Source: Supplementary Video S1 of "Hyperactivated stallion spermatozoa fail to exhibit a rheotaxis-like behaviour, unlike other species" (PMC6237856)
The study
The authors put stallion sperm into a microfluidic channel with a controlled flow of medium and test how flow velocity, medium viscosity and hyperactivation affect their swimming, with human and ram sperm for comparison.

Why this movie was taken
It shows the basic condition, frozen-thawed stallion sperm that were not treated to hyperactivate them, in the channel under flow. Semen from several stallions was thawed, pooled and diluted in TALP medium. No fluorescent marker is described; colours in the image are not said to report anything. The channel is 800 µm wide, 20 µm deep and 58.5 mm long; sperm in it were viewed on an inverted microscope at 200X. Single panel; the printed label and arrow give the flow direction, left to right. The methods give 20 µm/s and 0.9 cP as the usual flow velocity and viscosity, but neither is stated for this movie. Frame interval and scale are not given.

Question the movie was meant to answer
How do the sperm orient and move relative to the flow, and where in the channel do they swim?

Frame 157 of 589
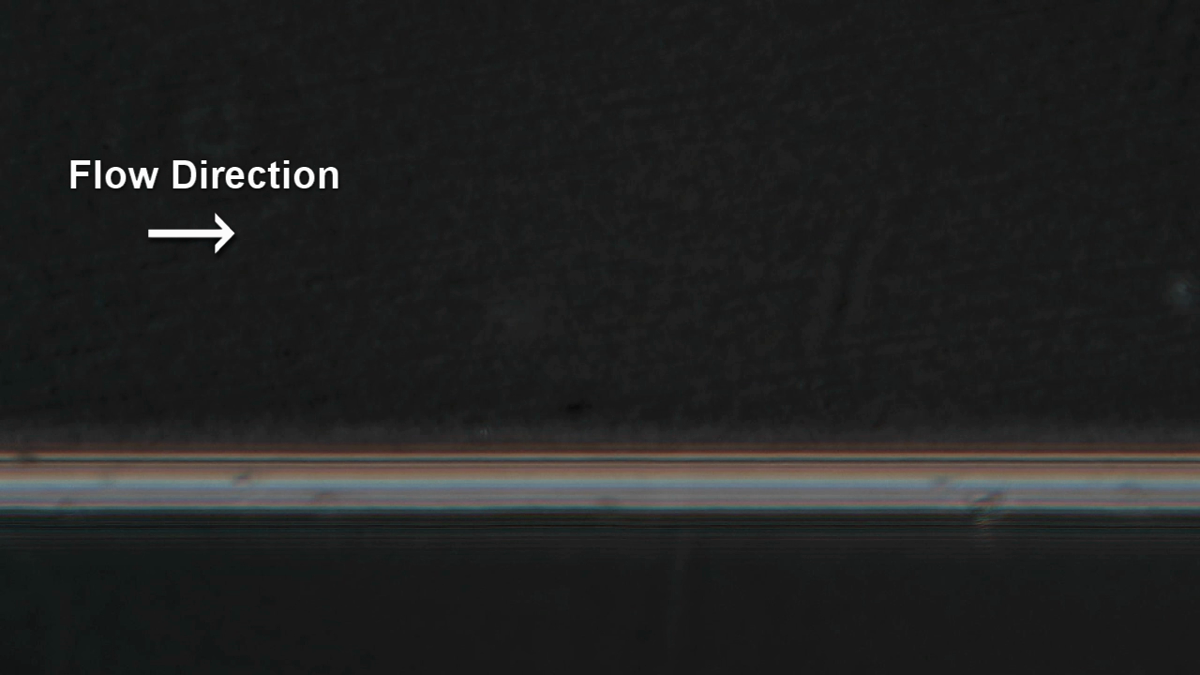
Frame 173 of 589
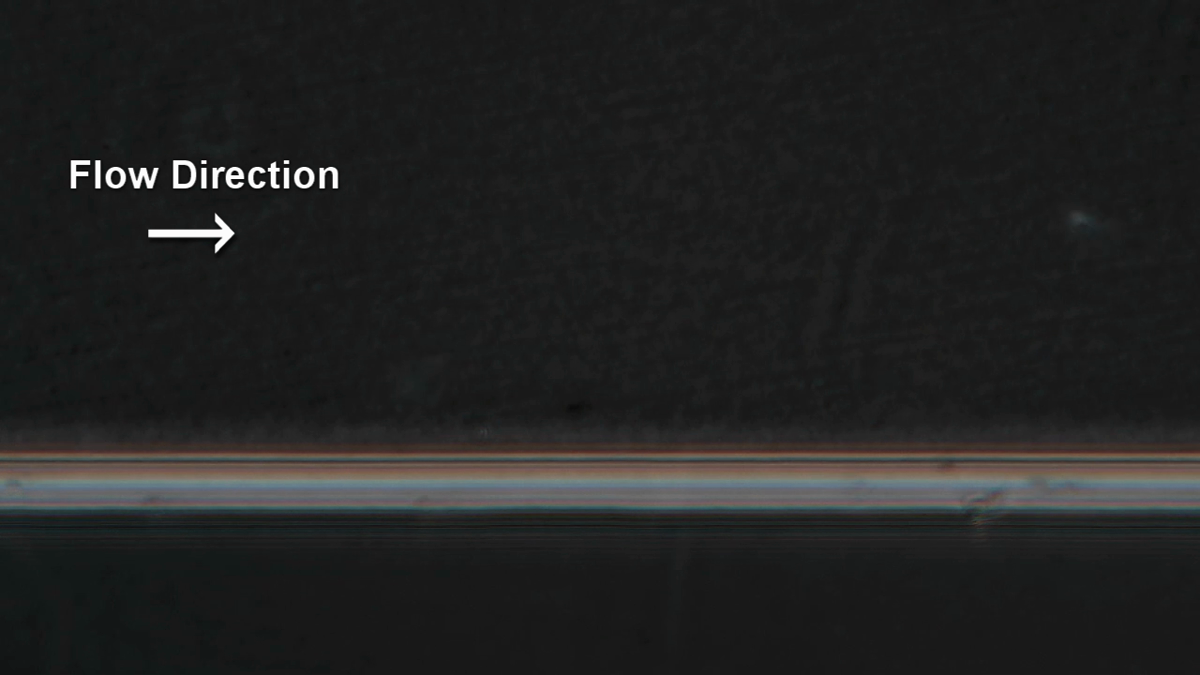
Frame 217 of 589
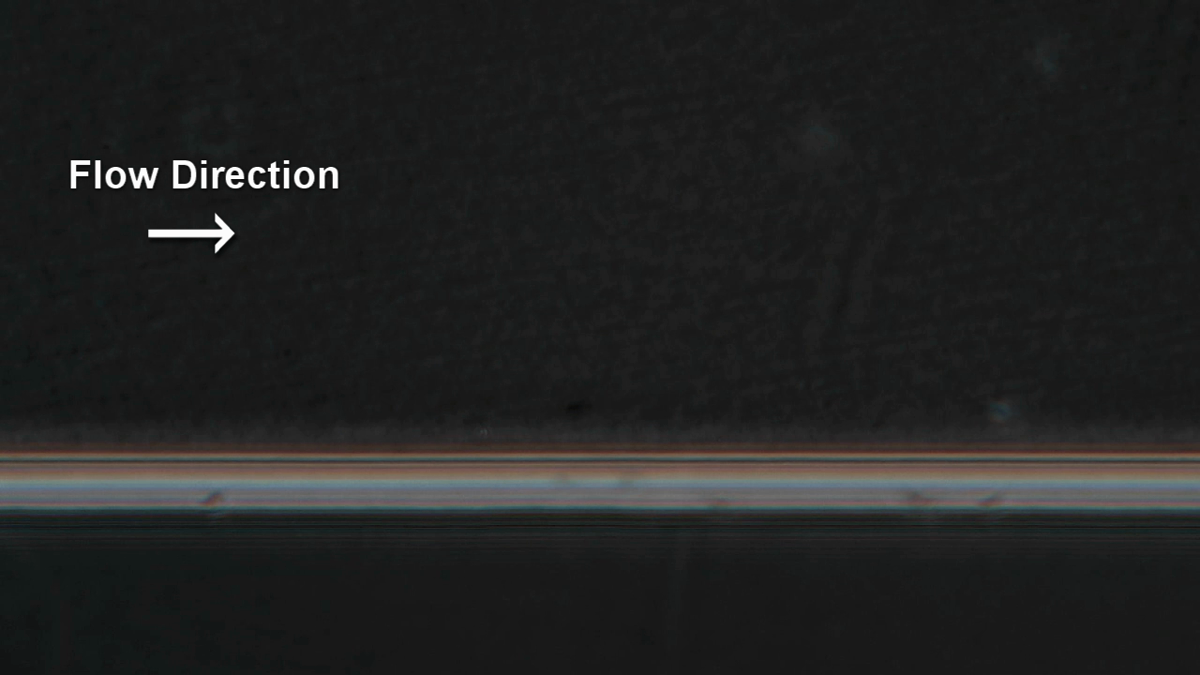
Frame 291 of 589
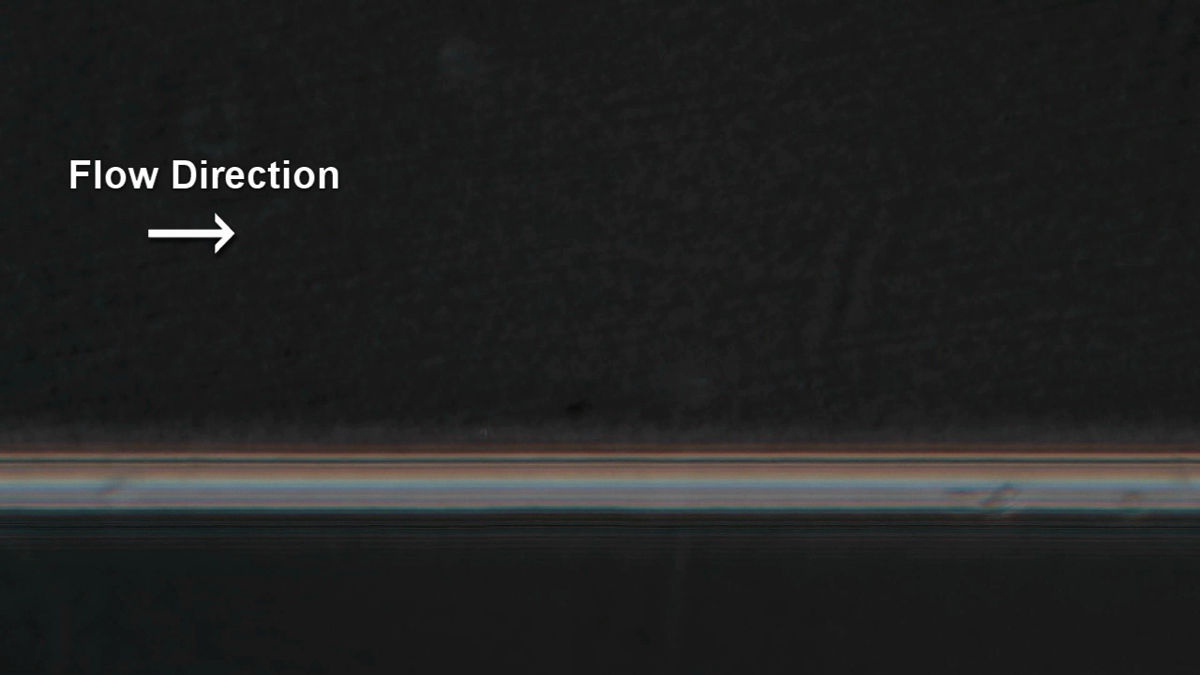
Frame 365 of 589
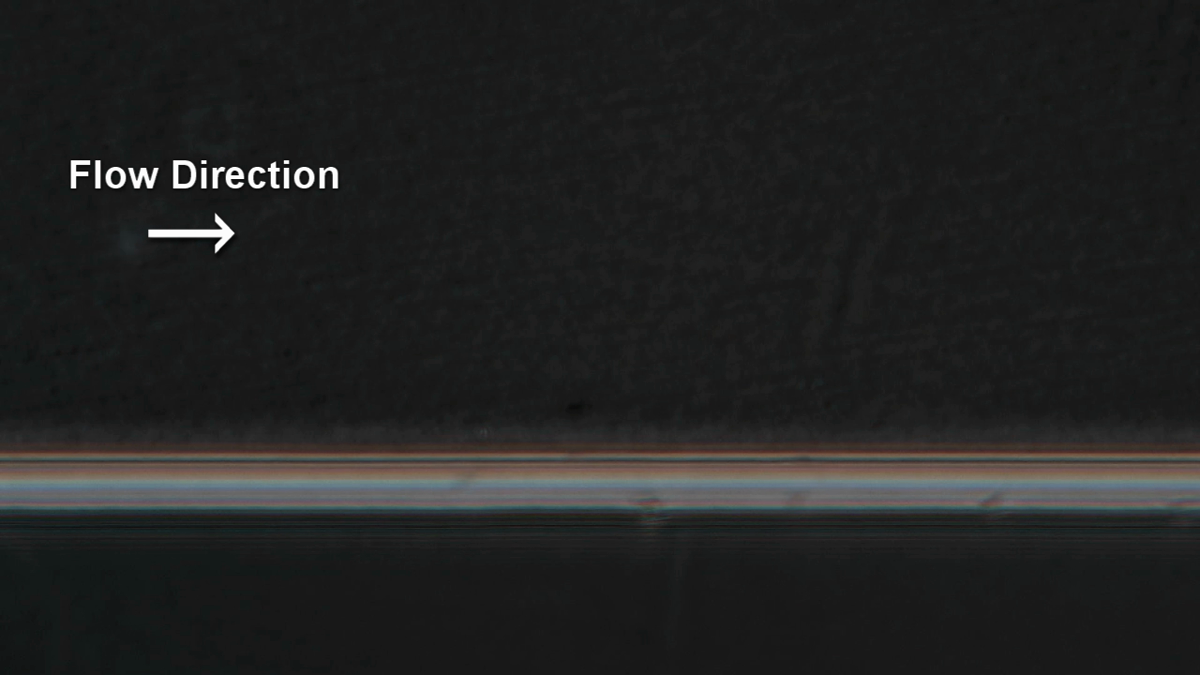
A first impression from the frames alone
A sperm crosses the lumen broadside without turning into the flow, then apparently turns upstream only after meeting the wall. Seen: the bright head points at the wall with the tail toward the lumen, and the cell slides downstream while holding this heading for about 40 frames. It sinks into the band at the edge of view, and within about ten frames a dark mark travels upstream from the same place. Established: rheotactic turning in other mammals depends on shear close to a surface. Inference: this cell may have been swimming at mid-depth, where vertical shear is weak, so the side wall supplied the turn. That would make the wall a place where cells are oriented, not only where they collect. The match across the edge of view is probable, not certain.

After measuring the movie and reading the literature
Stallion sperm turn upstream at the side wall
One stallion sperm that crossed the channel almost at right angles to the flow very probably swung round to swim upstream just after reaching the side wall, and three sperm in a companion movie turned upstream there in full view, but two others turned upstream in open fluid, so the wall is not required.

Two limits come first. The turn in the main movie happens at the edge of view, and there is no channel movie without flow, so the cause cannot be tested.

What is seen is sound. One sperm crosses the lumen nearly broadside in frames 211-248, moving 12.1 px/frame toward the wall and 3.4 downstream. Its head tilts slightly downstream, at 66-68 degrees, then about 87 near the wall; this weak rotation (p=0.04) means it may have turned a little before contact. At the wall it becomes a dark spot clipped by the frame edge, steps inward from y 458 to 479, and a spot from there runs upstream at about 7 px/frame. An unrelated mark would appear in such a window about one time in four, but the near-continuous spot makes the same cell very probable. A second mark nearby is another cell.

The event repeats in fresh sperm under flow (S7). All 3 of 3 followable cells arriving broadside or tilted downstream ended up swimming upstream along the wall, in full view; a fourth arrived as the movie ended. Two, tilted downstream on arrival, turned clearly after contact. The third already leaned upstream just before entering the wall band, so the wall may not have started its turn. One of the clear two had also rotated from about 31 to 51 degrees during its approach. Hyperactivated movies had no moving cells in the wall band.

Two cells count directly against the wall being necessary: one in this movie, in the same frames, and one in S7 go from near-broadside to upstream in open lumen in about 18 frames. Whether the wall makes turning faster or likelier could not be measured, because lumen tracks break too often. Mid-depth swimming is untested.

The likeliest account is the known one: head in slow fluid at a surface, tail in faster fluid, cell swinging like a weathervane. The nearest paper opened describes this for human and bull sperm (PMC4031982); it is argued to be passive in human sperm (PMC4804285) and modelled in bacteria (PMC6668461). What remains new is stallion sperm turning on arrival at a side wall. The source paper reports upstream orientation and wall preference, and its figures plot counts or wall percentages, not turning. My search covered abstracts and selected passages only. The claim covers four arrivals in two movies of untreated stallion sperm, and no wider group.

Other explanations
1) Mid-depth swimmer with weak vertical shear, turned only by the wall: 20%. For: heading roughly held for 35 frames while another cell turns in the lumen. Against: no depth readout; in a 20 um channel a cell of roughly 60 um (established, approximate) is never far from floor or ceiling; the initial downstream tilt alone lengthens the turn.
2) A different cell supplies the upstream mark in S1: about 10%. For: clipping, about 1-in-4 chance of a mark in the window. Against: near-continuous edge spot. Would not affect S7.
3) Wall alignment with no role for flow: about 10% as sole cause. For: no no-flow wall control. Against: two of two downstream-tilted S7 arrivals reversed to upstream, where alignment alone would send them downstream.
4) Turning that would have happened anyway in the lumen, wall incidental: about 20%, overlapping with the main account. For: two lumen turns and the early lean or rotation of two S7 arrivals. Against: the two clear S7 turns happen within about 10 frames of wall contact after long uncorrected approaches.
5) Active flow sensing: under 5%; PMC4804285 found no beat or calcium change in turning human sperm.

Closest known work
Nearest: PMC4031982 (opened, passages): human and bull sperm at a surface; tail in faster flow gives a torque turning the head upstream; U-turns after flow reversal. Same mechanism. What is left as new: stallion sperm, and the turn seen on arrival at the side wall of a shallow channel.
PMC4804285 (opened, passages): human sperm rheotactic turning is passive; no side-wall arrival in passages read.
PMC6668461 (opened, passages): E. coli; weathervane effect, credited to sperm work; lateral walls excluded from its data.
PMC8387022 (opened, passages): bull sperm rolling, wall-following, rheotaxis; no side-wall turning under flow in passages read.
PMC4876399 (abstract only): bull sperm concentrate in corners; position, not turning.
El-Sherry bull study (cited in the source paper, not opened): wall-following cells move upstream faster.

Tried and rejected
That the upstream mark was the cell already in the band at y about 500: it is separate from the one emerging at y 479 in frame 261. That the cell drifted passively: it moves 12 px/frame across the flow. Automatic counting of edge entries was too strict (2 against about 25 visible), so entries were counted by eye. A follow-up of how lumen broadside runs end failed: most S7 tracks end or are relinked to other cells within a few frames, so no rate of lumen turning per broadside cell is given. Depth from focus was not attempted because head flashes dominate brightness.

